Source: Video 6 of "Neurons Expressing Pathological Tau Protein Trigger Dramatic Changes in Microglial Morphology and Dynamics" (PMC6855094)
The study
The authors use live confocal imaging of transgenic zebrafish to examine the shape, dynamics and phagocytic activity of microglia, the brain's resident macrophages, in brains whose neurons express a disease-causing human Tau protein (hTau P301L), compared with brains lacking it.

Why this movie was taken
It is a close-up of one microglial cell in the optic tectum of a living, anaesthetised 7 dpf Tg(ApoE-eGFP; HuC-hTauP301L:DsRed) fish; a companion movie shows a cell in a Tg(ApoE-eGFP) fish without the Tau transgene. It is a single-panel 3D reconstruction made in Imaris, not raw fluorescence. Green: transparent surface of the microglial cell (eGFP). Red: hTau P301L-expressing neurons (DsRed; mosaic expression). The thin coloured line is the cell-body track, coloured by time from blue (early) to red (late), as in the key at lower right. About 30 s between frames; the printed clock runs from 0 to about 35 min. Scale bar 10 µm.

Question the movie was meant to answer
How do the microglial cell's body, shape and processes behave over time, and what is their relation to the hTau P301L-expressing neurons?

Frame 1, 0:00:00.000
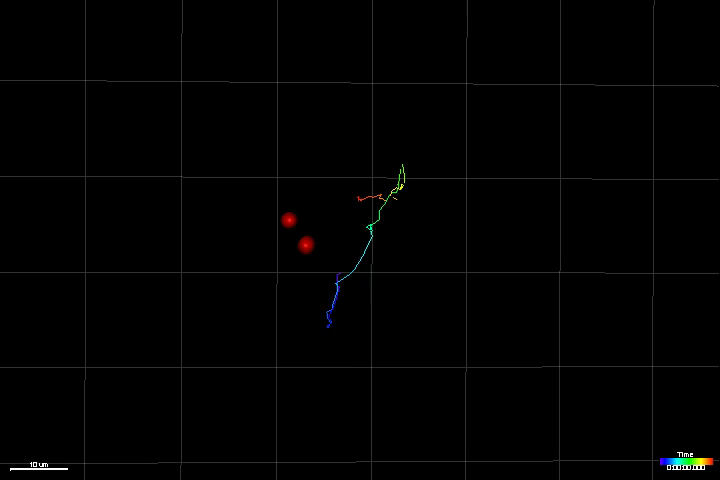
Microglia are the macrophages that live in the brain. In the larval optic tectum they share tissue with densely packed neurons, and they sample it by extending and retracting two kinds of process. In larval zebrafish, thin filopodia are built on actin, while thicker, slower branches hold both actin and microtubules, and it is the branches that can engulf (PMC9674339). Microglia can be drawn by nucleotides, lipids and other cues from stressed or dying neurons, and then engulf the debris. In ramified microglia, the processes usually do most of this surveying while the body moves little, although larval microglia can also relocate. Here the ApoE reporter marks one microglial cell, and DsRed marks scattered neurons carrying hTau P301L, a mutant that promotes Tau pathology. The test is whether this cell keeps surveying from a fixed post or changes shape and roams, and whether it engages those neurons.

At time zero the microglial surface is not rendered, so neither its shape nor any contact can be judged. Two Tau-expressing neurons lie close together, drawn as smooth spheres that probably do not show their true outlines. The body's whole future track is already drawn: it starts roughly 8 µm from the nearer neuron in this view, doubles back, spans about 30 µm, then turns toward the neurons' side without reaching them. That predicts a mobile, repeatedly reorienting cell, but not why it moves.

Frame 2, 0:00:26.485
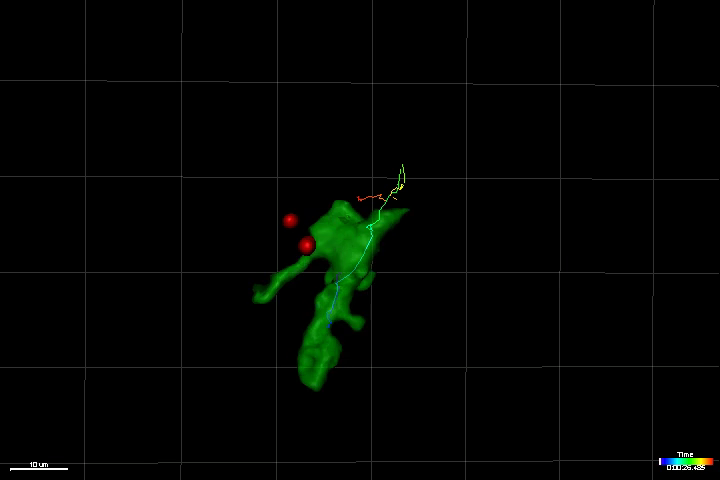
The microglial cell is already stretched out alongside the Tau-expressing neurons. Its sudden appearance is the rendering switching on, not a cell arriving, so no movement can be read from this interval. The cell spans about 35 µm, with two broad lobes joined by a narrower waist, a tapered tip, a few blunt stubs and one process about 11 µm long. Such a thick, sparsely branched form fits a migrating or phagocytic cell better than a finely ramified surveyor. It does not by itself mean activation by Tau, because microglia of the optic tectum are often amoeboid in ordinary young zebrafish (PMC8501082), and surface smoothing may hide thin filopodia.

The nearer neuron sits against the upper lobe, where the long process leaves it, so the earlier 8 µm gap was only to the body's centre. This could be contact or overlap in depth; no phagocytic cup or enclosed neuron is visible. The track starts near the waist and first heads into the lower lobe, so its early leg probably reflects cytoplasm shifting between lobes as much as true migration.

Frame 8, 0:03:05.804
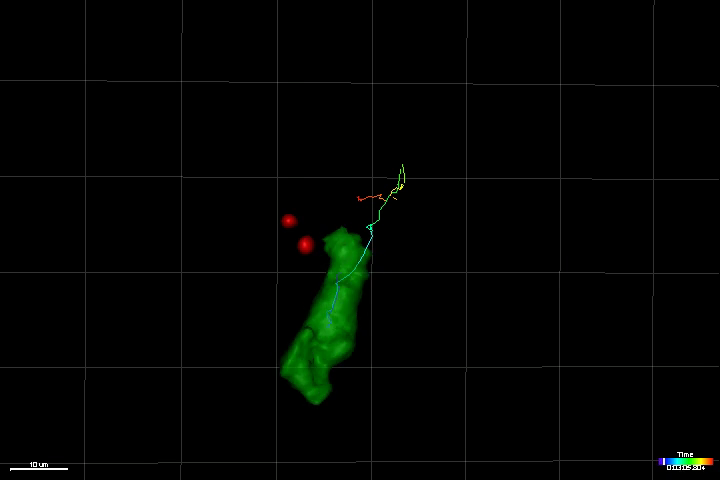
The microglial cell pulls in its processes and shifts its bulk away from the Tau-expressing neurons, changing from a branched form to a compact, elongated one in under three minutes. The long process and the opposite tapered tip disappear between about 0:53 and 1:19. Losing 11 µm in one interval is faster than typical microglial process retraction, so the process probably also thinned below what the surface can render.

The rest is more gradual. The upper lobe shrinks, the waist fills in and the lower lobe broadens, its end advancing about 2 µm and becoming notched. This supports the earlier idea that the first track leg reflects cytoplasm redistributing, probably by actomyosin contraction at one end and protrusion at the other. A side stub merges with the flank, and a blunt bulge at the waist comes and goes.

The upper lobe has now drawn clear of the nearer neuron. Both neurons remain, so any contact was brief and ended without visible engulfment.

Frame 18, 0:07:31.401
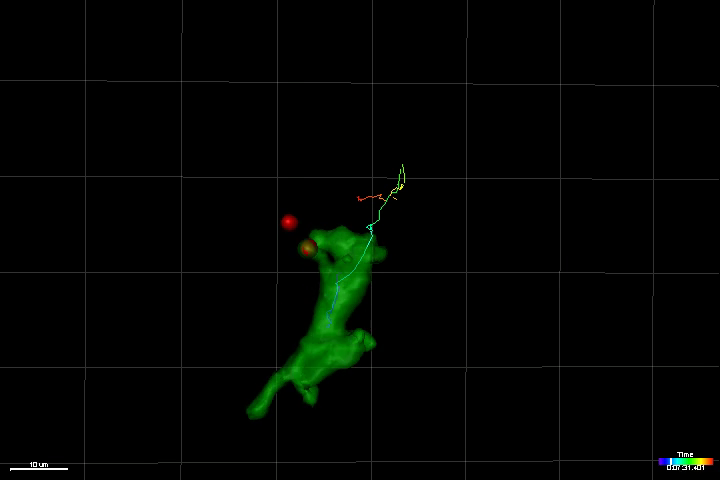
The microglial cell now probes in several directions and returns to the nearer Tau-expressing neuron, so the earlier withdrawal did not end their interaction. For about three minutes the upper end stays narrow and 2-3 µm clear of the neuron, while the lower lobe puts out blunt protrusions. Most fold back within a minute or so, but one persists, its tip ending roughly 9 µm beyond the former lobe edge. This turnover probably reflects local cytoskeletal assembly competing with contraction.

By 6:38 a flank protrusion touches the neuron, and by 7:05 the neuron is seen entirely through microglial surface. That surface follows the neuron's outline as a thin, concentric shell, which suggests close wrapping or an early phagocytic cup more than a lobe merely lying in front. By 7:31 the upper end has broadened, two short arms converge on the neuron, and the shell has patchy gaps, so the wrapping is incomplete or unstable; uptake is not shown. The neuron has barely moved, so the microglial cell came to it. The approach fits a local cue from the neuron, but random sampling could also produce it.

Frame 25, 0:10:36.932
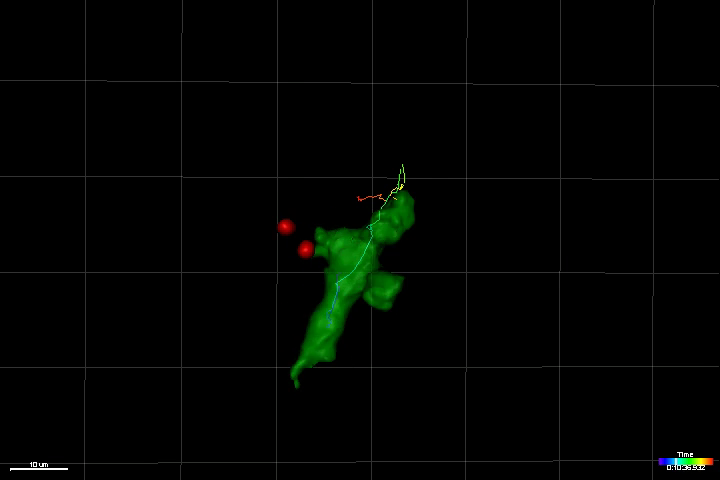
The microglial cell embraces the nearer Tau-expressing neuron, then lets it go while reversing its polarity. Until about 10:10 the neuron stays veiled by the microglial surface, and from about 9:17 to 9:44 an arm curves around it. By 10:37 it lies uncovered beside two blunt stubs, essentially in place. The veiling lasted about three minutes and ended without uptake, so it looks like an aborted phagocytic attempt. In larval zebrafish microglia, about 40% of cups around dying neurons are abandoned, counting cups held for at least 1.5 minutes and then released (PMC9674339). Brief inspection, or overlap in depth, could look similar.

Meanwhile the long lower process collapses between about 7:58 and 8:24, and the lower lobe narrows to a tapered tail. A thin protrusion tests the opposite end, withdraws, and is then replaced within one interval by a broad lobe that reaches roughly 9 µm past the former edge. A flank arm also swells. Contraction at the rear is probably driving cytoplasm into actin-rich protrusions. The new front lies along the future track, leading away from the neurons, so it points to true relocation.

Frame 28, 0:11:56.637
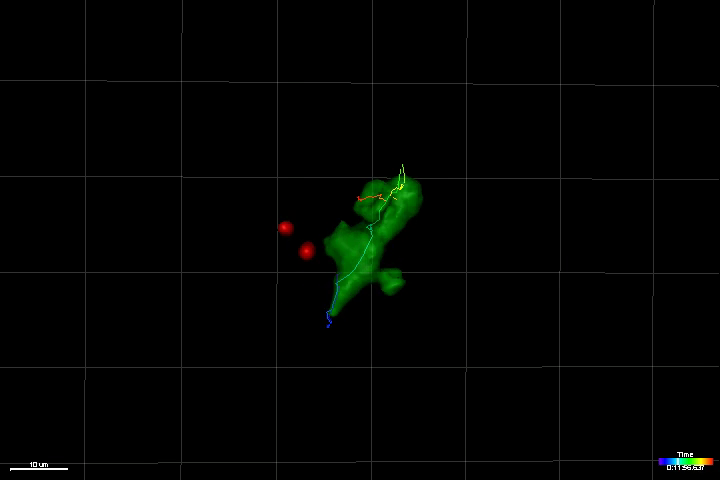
The microglial cell now relocates, hauling its body away from its old position, which supports the earlier prediction of true migration. The first step is the fastest: within about 27 s a rounded front advances roughly 5 µm on a narrow neck, while the opposite tail shortens by 8-9 µm. Some of that loss may be a thin tip dropping below what the surface can render. By 11:30 the front has stalled and the neck has thickened, as if cytoplasm is flowing in behind it. The rear then tapers and shortens further, uncovering the far turn of the early track while still covering its starting point. This sequence fits front protrusion coupled to actomyosin contraction and detachment at the rear.

By 11:57 the front has slipped back about 2 µm and a broad second lobe has emerged beside it within one interval, on the side facing the neurons, so direction is still being explored. The stubs beside the nearer neuron have been withdrawn, leaving a gap of about 1.5 µm. Both neurons remain in place, with no visible uptake.

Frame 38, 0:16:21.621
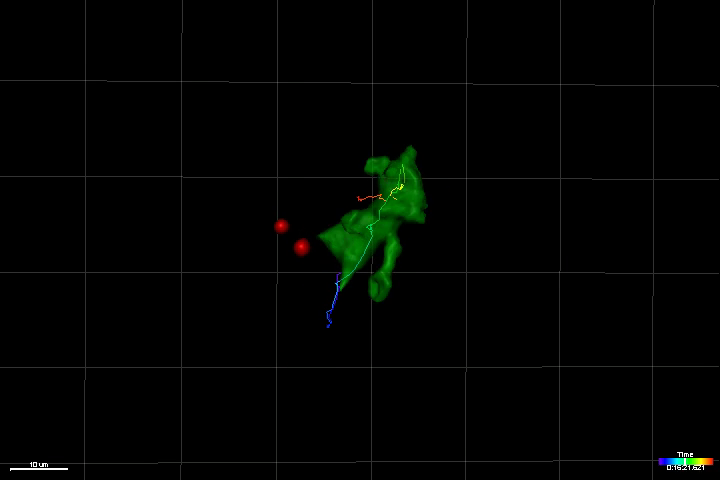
The microglial cell keeps its new position but slows its relocation, turning to multidirectional probing and a third approach to the nearer Tau-expressing neuron. The lobe beside the front is gone by 12:49, while a neuron-side arm rises and then swings down. By 13:42 a broad lobe meets that neuron, which by 14:09 appears seated in its margin. The neuron is never veiled this time, so the cell touches without visibly wrapping. By 15:02 only a small forked tip still touches it, and by 16:21 a gap of about 1.7 µm separates cell and neuron. This contact lasted about 80 s, shorter than the last, and again ended without visible uptake. Repeated returns make a local cue more plausible, but chance sampling from nearby remains possible.

The opposite flank swells, thins to a knobbed stalk, disappears, then regrows into a bulb-tipped process about 12 µm long. Such turnover probably reflects protrusions competing for a shared pool of cytoplasm, membrane and cytoskeleton. The leading tip and tail each end about 5 µm farther along, but the tail re-extended on the way, so migration is stop-and-go.

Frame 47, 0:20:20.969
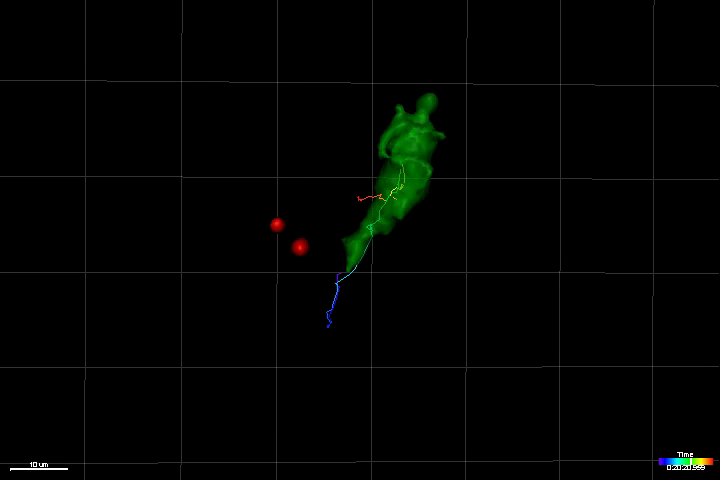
The microglial cell resumes relocating away from the Tau-expressing neurons, streamlining into one elongated axis. It first stretches both ways: by about 16:48 the tail and the flank process lengthen together while the front spreads. The front then rounds into a bulb and reaches about 9-10 µm ahead by 18:34, slips back roughly 4 µm, and re-extends to end near that maximum. The tail recovers only about 3 µm, so the gain is more front extension than whole-cell travel.

The flank process collapses to a spike, refills into a broad lobe, then disappears by 20:20, supporting the idea of fronts competing for shared cytoplasm. The front now carries a knob and thin curved arms, probably actin-rich ruffles; they resemble cups, but no labelled target lies there.

The neuron-side arm all but touches the nearer neuron again at 17:15, only about 0.2 µm away in this view, then thins and withdraws within a minute, leaving a gap of nearly 6 µm by the end. Both neurons remain, so any cue from them is not holding the cell.

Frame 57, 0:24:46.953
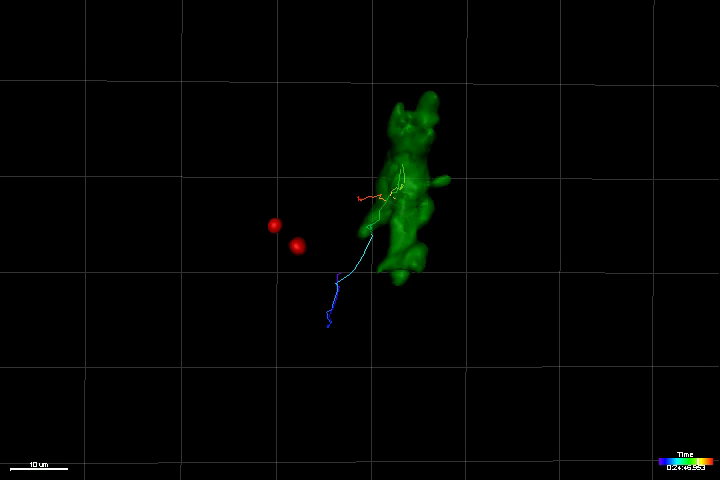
The microglial cell halts its relocation and redirects growth to its rear, building a second rear extension beside the old tail. The front tip barely moves while the ruffles and arms behind it turn over and largely subside, so the leading end stays anchored but no longer advances. The old tail retracts by 6-7 µm overall. Between about 22:33 and 23:26, a thick lobe pushes out roughly 11 µm, then gains only a little more and splays into a lobed foot by 24:47. Such fast filling probably reflects pressure-driven cytoplasmic flow with actin assembly, though some lobe may have been hidden in depth. The track's turn back here therefore probably reflects mass returning rearward more than whole-cell migration.

On the flank away from the neurons, a process curls into a bulb by 23:53, then shrinks to a small club. It could be sampling unlabelled material, but no target is visible. The nearer Tau-expressing neuron is now about 9 µm from the cell, and the new lobe does not aim at it.

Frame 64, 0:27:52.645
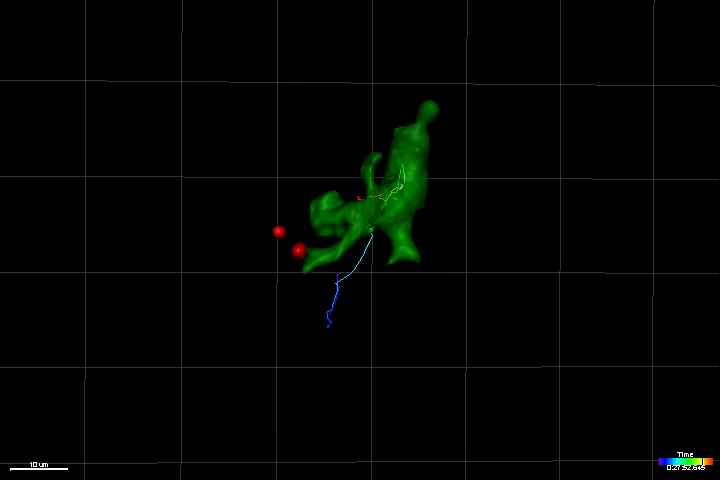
The microglial cell repolarizes toward the Tau-expressing neurons and makes another approach to the nearer one. It first probes its old territory: within about 27 s the rear sends out a thin stalk with a broad end, which reaches the early part of the track by 25:40. By 26:32 this has shrunk to a spike, and it is gone by 26:59.

As the rear probe collapses, the neuron-side arm swells, gaining about 6 µm by 26:32, pausing, then advancing another 5-6 µm. By 27:26 its tip is within about 0.7 µm of the nearer neuron, and by 27:52 it lies against it. The arm has then split into a slender branch touching the neuron and a thick lobe facing both neurons, while a hooked process rises from its base. The front's side lobes are absorbed, leaving a smooth trunk and nearly stationary knob, again as if fronts share cytoplasm.

This return from about 9 µm strengthens the case for a local cue, though revisiting by chance remains possible. The branches flank the neuron but do not enclose it.

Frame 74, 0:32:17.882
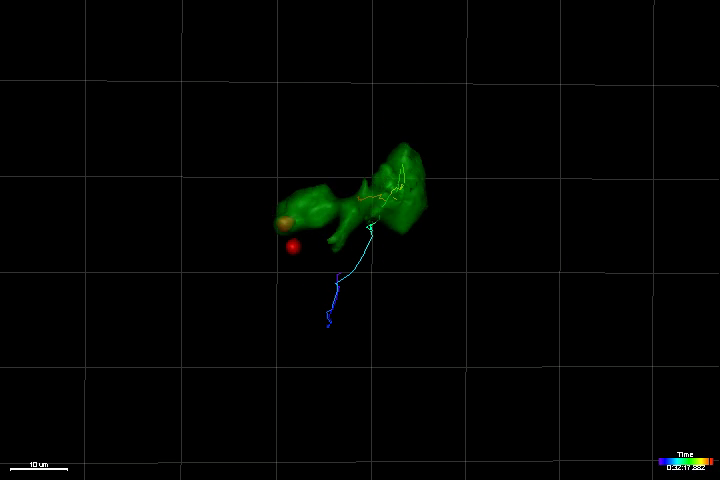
The microglial cell switches from the nearer to the farther Tau-expressing neuron, in two tries, and then commits a thick arm to it. By 28:19 the arm's broad lobe already veils the farther neuron while its slender branch still touches the nearer one. By 28:46 the arm has let go of both and shrunk back, leaving the farther neuron's outline drawn out toward the cell, as if tugged. By 29:12 a thin stalk with a branched tip returns, and the farther neuron is veiled again. The veil is a thin shell around the neuron, slightly ahead of the visible stalk, as if a fine cup had outrun what the rendering resolves.

By 30:05 the stalk has filled into a thick lobe that stays on the neuron through 32:17, probably by cytoplasm flowing into an anchored arm. Meanwhile the front, rear foot and side processes retract, leaving a rounded body joined to the lobe by a neck. A second arm twice reaches past the nearer neuron, around 29:12-29:38 and 30:58-31:25, and shortens each time.

The contacted neuron shifts 1-2 µm toward the cell, perhaps pulled, but the uncovered neuron also drifts about 1 µm, so tissue movement may contribute. The second veiling lasts over three minutes, about as long as the nearer neuron's early covering. This makes it a good candidate for phagocytosis, but that earlier covering was released, overlap in depth remains possible and internalization is not shown. The attracting cue, if any, need not come from the nearer neuron.

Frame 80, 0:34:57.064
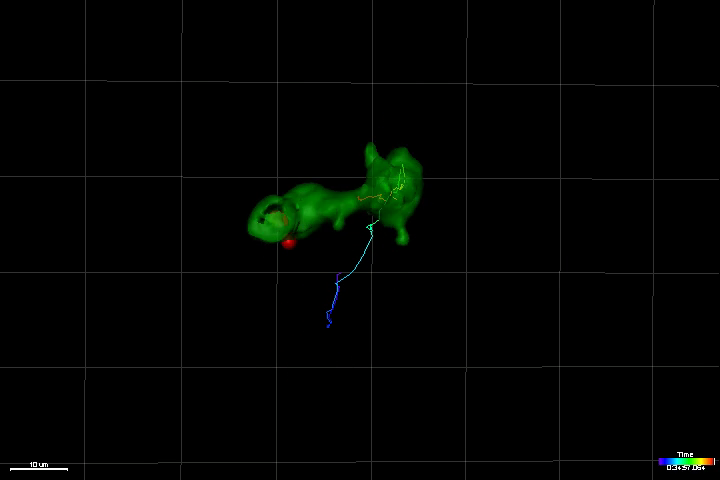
The microglial cell builds what looks like a phagocytic cup at the end of its arm and works it over the farther Tau-expressing neuron. By 32:44, within one interval, the arm tip opens into a ring 8-10 µm across, mostly beyond the neuron, which sits at its inner margin. The ring persists. From 33:37 the neuron is increasingly hidden, and by 34:30 it shows through the opening; now only fragments remain visible. Such a ring fits actin-driven membrane closing around a target, large enough for a soma bigger than the roughly 3 µm sphere drawn. This is the strongest evidence of engulfment so far, though sealing and digestion are not shown. What is still visible of the neuron stays within the ring and has not been carried toward the body, as a completed phagosome would be (PMC9674339), and occlusion in depth could also hide it.

The lobe also partly covers the nearer neuron around 33:37-34:04, then releases it by 34:30, too briefly to show whether the cell is choosing between them. The body barely moves: the arm does the work, while the body puts out a transient spike, a ruffled lobe that shrinks to a finger, and a bulb-tipped process.

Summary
Larval microglia survey brain tissue with thin actin filopodia and thicker branches that also contain microtubules (PMC9674339). This cell uses thick, sparse arms and a mobile body. It first compacts (0:53–3:05), then probes, and wraps the nearer Tau-expressing neuron as a thin shell (7:05–10:10) before releasing it. It next reverses polarity: a new front advances and the rear retracts (10:37–11:57). Stop-and-go relocation follows, interrupted by another brief contact without wrapping (13:42–15:02) and a near-touch at 17:15, and the cell elongates away from the neurons by 20:20. From about 22:33 it redirects mass rearward, and by 27:52 an arm has returned to the nearer neuron. At 28:19 the arm also covers the farther neuron, lets go of both by 28:46, then reaches the farther one again at 29:12 and fills into a thick lobe by 30:05. A cup-like ring opens at its end by 32:44, and only fragments of that neuron remain visible at 34:57. Fronts commonly grow as others shrink, suggesting that they share limited cytoplasm, membrane or cytoskeleton.

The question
The movie answers partly. It clearly shows a mobile, continually reshaping microglial cell: its track spans about 30 µm and doubles back, and its shape differs markedly at 7:31, 16:21, 24:46 and 34:57. Some track displacement reflects cytoplasm shifting between lobes rather than migration. In the companion movie without Tau, by contrast, the cell's centre stays within about 2 µm for 27 minutes and it keeps many fine processes. The cell here repeatedly approaches the nearer neuron and leaves it without visible uptake (7:05–10:37, 13:42–15:02, 27:52–28:46). Its arm then appears to engulf the farther one (32:44–34:57), but overlap in depth remains possible, and sealing, transport to the body and digestion are not shown. One cell per condition cannot show that Tau causes this behaviour, because microglia of the tectum are often amoeboid without it (PMC8501082).

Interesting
First, the microglial cell wraps and releases the nearer neuron, and also covers, drops and re-covers the farther one. Aborted cups are common in larval microglia, about 40% of attempts, and reportedly do not depend on the target's apoptotic stage (PMC9674339), so release need not mean that the nearer neuron lacked an "eat-me" signal. Living mouse neurons with Tau filaments do expose phosphatidylserine (PMC6161320). Confidence is moderate for the contacts and low for selectivity. Imaging an annexin V reporter with Tau-DsRed across many encounters would test it.

Second, the final ring is 8–10 µm across, around a neuron drawn at roughly 3 µm. The cup could be enclosing a larger soma or unlabelled material, or it could be a macropinocytic ruffle; raw images of another cell in this line show a ring around an unlabelled space. Confidence that it is a phagocytic cup is moderate. The movie ends about two minutes after the ring forms, before early endosomes (about 5 minutes) or lysosomes (about 10 minutes) would be expected at a new phagosome (PMC9674339). Longer raw recordings with membrane, PI(3)P and acidification reporters would show whether it seals and matures.

Third, late capture uses a long arm while the body stays nearly still, and other extensions retract as it fills. Competition for cytoplasm and membrane could explain this. So could the cell's single centrosome, which in larval microglia moves into one branch before successful engulfment but not toward aborted attempts; losing microtubules makes these cells drop their branches and migrate to targets instead (PMC9674339). Confidence is moderate for the pattern and low for the mechanism. A centrosome and microtubule reporter, with volume measurements, would test whether the centrosome enters the late arm but not the early one.

